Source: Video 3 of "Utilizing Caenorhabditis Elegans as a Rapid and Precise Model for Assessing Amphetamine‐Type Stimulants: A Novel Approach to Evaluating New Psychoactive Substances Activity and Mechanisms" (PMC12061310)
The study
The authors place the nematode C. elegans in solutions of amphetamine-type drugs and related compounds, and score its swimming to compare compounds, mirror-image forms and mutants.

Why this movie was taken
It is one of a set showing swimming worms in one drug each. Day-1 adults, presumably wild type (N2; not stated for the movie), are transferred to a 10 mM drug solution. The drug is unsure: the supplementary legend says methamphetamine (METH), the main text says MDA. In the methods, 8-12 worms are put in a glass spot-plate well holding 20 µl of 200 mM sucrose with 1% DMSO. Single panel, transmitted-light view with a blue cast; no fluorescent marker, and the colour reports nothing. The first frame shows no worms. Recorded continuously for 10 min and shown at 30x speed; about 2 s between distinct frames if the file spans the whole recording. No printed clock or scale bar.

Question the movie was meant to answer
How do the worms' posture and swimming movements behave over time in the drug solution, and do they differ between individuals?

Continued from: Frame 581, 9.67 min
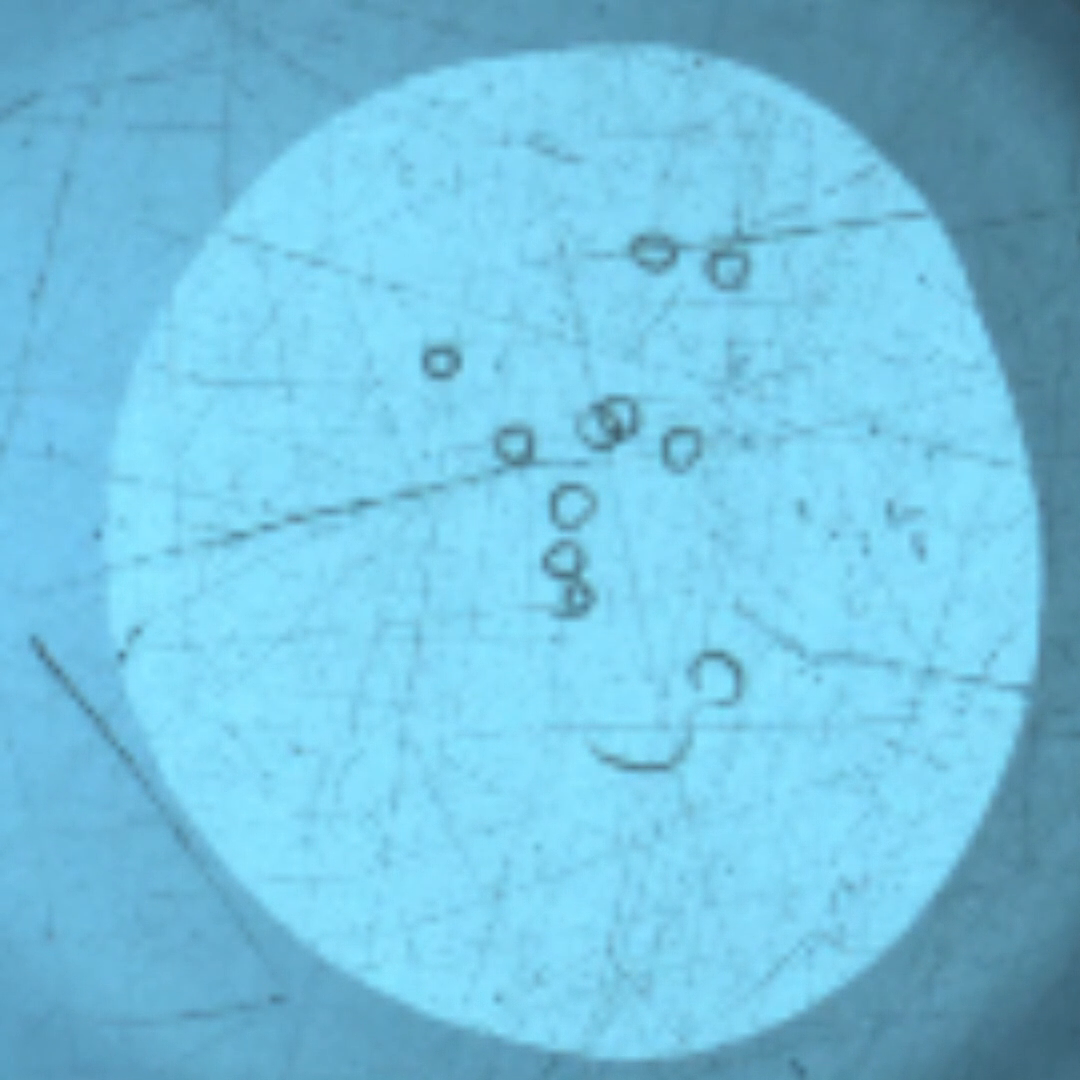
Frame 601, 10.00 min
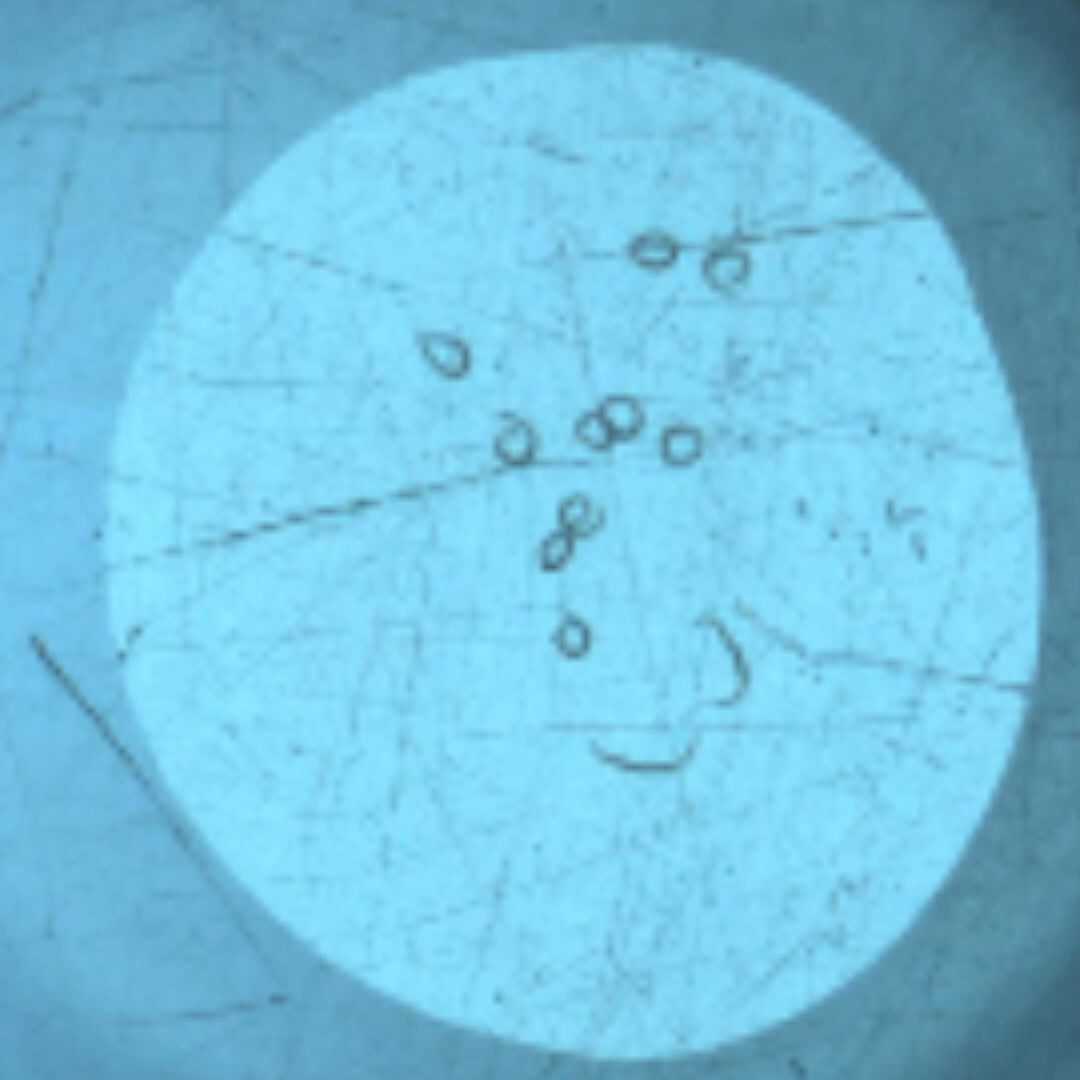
The worms end the ten minutes with one-sided contraction still dominant and little movement: ten of twelve are curled in the last frame, and none regains sustained swimming. Yet at least one coiled worm can still bend to both sides. The lowest coil of the central column opens into an arc at 9.90 min, is a ring at 9.93, stretches into a full S at 9.97 and is a ring again at 10.00. An S needs muscle shortening on both sides, so dorsoventral drive is intact there, merely brief.

The bias varies in others too. The isolated coil loosens into a teardrop by 9.93 and an open U at 9.97 before partly reclosing, while the upper worm of the column winds from a wide ring into a spiral by 9.73 and holds it. Between the two column worms, one ring becomes a short dark streak from 9.90 and a narrow loop at 10.00, probably a flat coil tilted edge-on, perhaps pushed when its neighbour opened.

The worm that had kept cycling unwinds from a near-circle to a shallower hook but never bends the other way here. The lowest worm keeps its arc. Long still holds broken by seconds-long releases argue for unbalanced motor drive with failing swimming rather than flaccid paralysis; drug specificity still needs the vehicle control.

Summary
Swimming requires dorsal and ventral body-wall muscle to contract in turn. Cholinergic excitation and GABAergic inhibition produce this alternation, and amines such as dopamine tune it.

Worms enter the drug at about 0.03 min, and at 0.07 min show mixed C, S and straight shapes, consistent with thrashing. Coiling starts by 0.27 min and involves about seven of twelve by 1.33 min, mostly with one end curled. By 3.70 min about ten are curled, mostly as rings. From about 2 min to the end, individuals open and re-coil, each on its own schedule, some with S shapes that need both muscle sides. Movement meanwhile declines: the share of the worms' outline shifting within 2 s falls from nearly two-thirds at the start to about a quarter at 4-5 min and about 5% in the last minute. At 10.00 min ten are curled; the other two hold open arcs.

This fits unstable dorsoventral motor balance plus progressive loss of swimming, not flaccid paralysis. The movie cannot identify the molecular target.

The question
Largely answered for this well. Posture changes from swimming-like bends (0.07 min) to persistent coiling within about a minute (1.33), with peaks near 3.70 and 9.67 to 10.00 min and no general recovery. The authors label this swimming-induced paralysis; here the paralysis is a held coil, broken by openings that become brief and rare after 9 min.

Individuals clearly differ: some coil early, some cycle for minutes, two swim for several minutes, and one keeps a shallow arc from about 7.43 to 10.00. Crossings prevent following every worm, so I cannot say whether any avoided coiling throughout.

Bend rate is not resolved at 2 s intervals, and the movie set has no vehicle-only well. In the companion movies, worms in AMPH or MDA end mostly as open arcs or nearly straight and still, whereas many in MDMA end coiled. If the vehicle was shared, coiling at the end is not simply an effect of the vehicle. Wild-type worms in sucrose alone do not show this paralysis in other work (PMC5972276). The unlike MDA movie slightly favours METH as the drug here, but one well each cannot settle it.

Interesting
1. Curling changes form: one end curls first, with a trailing tail (1.33 min), whereas later most bodies form near-complete rings (4.57, 10.00). One-sided drive may begin at one end and spread. I am fairly sure of the shapes, but not of the mechanism or which end leads. Higher magnification with head and vulva identified, plus muscle calcium imaging, would test this and show whether the contracted side is dorsal or ventral.

2. Coils open and close asynchronously, within 2 s, even at the end (4.57 to 4.60; an S at 9.97 and a ring at 10.00). Each animal's motor circuit may switch between two states. In other work, about a quarter of paralysed *dat-1* mutants revert for some 6 s at a time (PMC3411251), so such bouts are compatible with excess dopamine. Confidence is high for reversibility, low for a true switch. Isolated worms filmed at 30 frames per second, including *dat-1*, *dop-3* and *lgc-55* mutants and GABA-deficient *unc-25*, would test it.

3. The lowest worm's arc persists for over two minutes without a visible stroke while its ends slowly spread to about twice their distance. This may be fading contraction in a truly paralysed animal, or a weak steady bias. Confidence is high that it barely moves, low for the cause. A gentle touch, muscle calcium imaging and washout would separate the two.

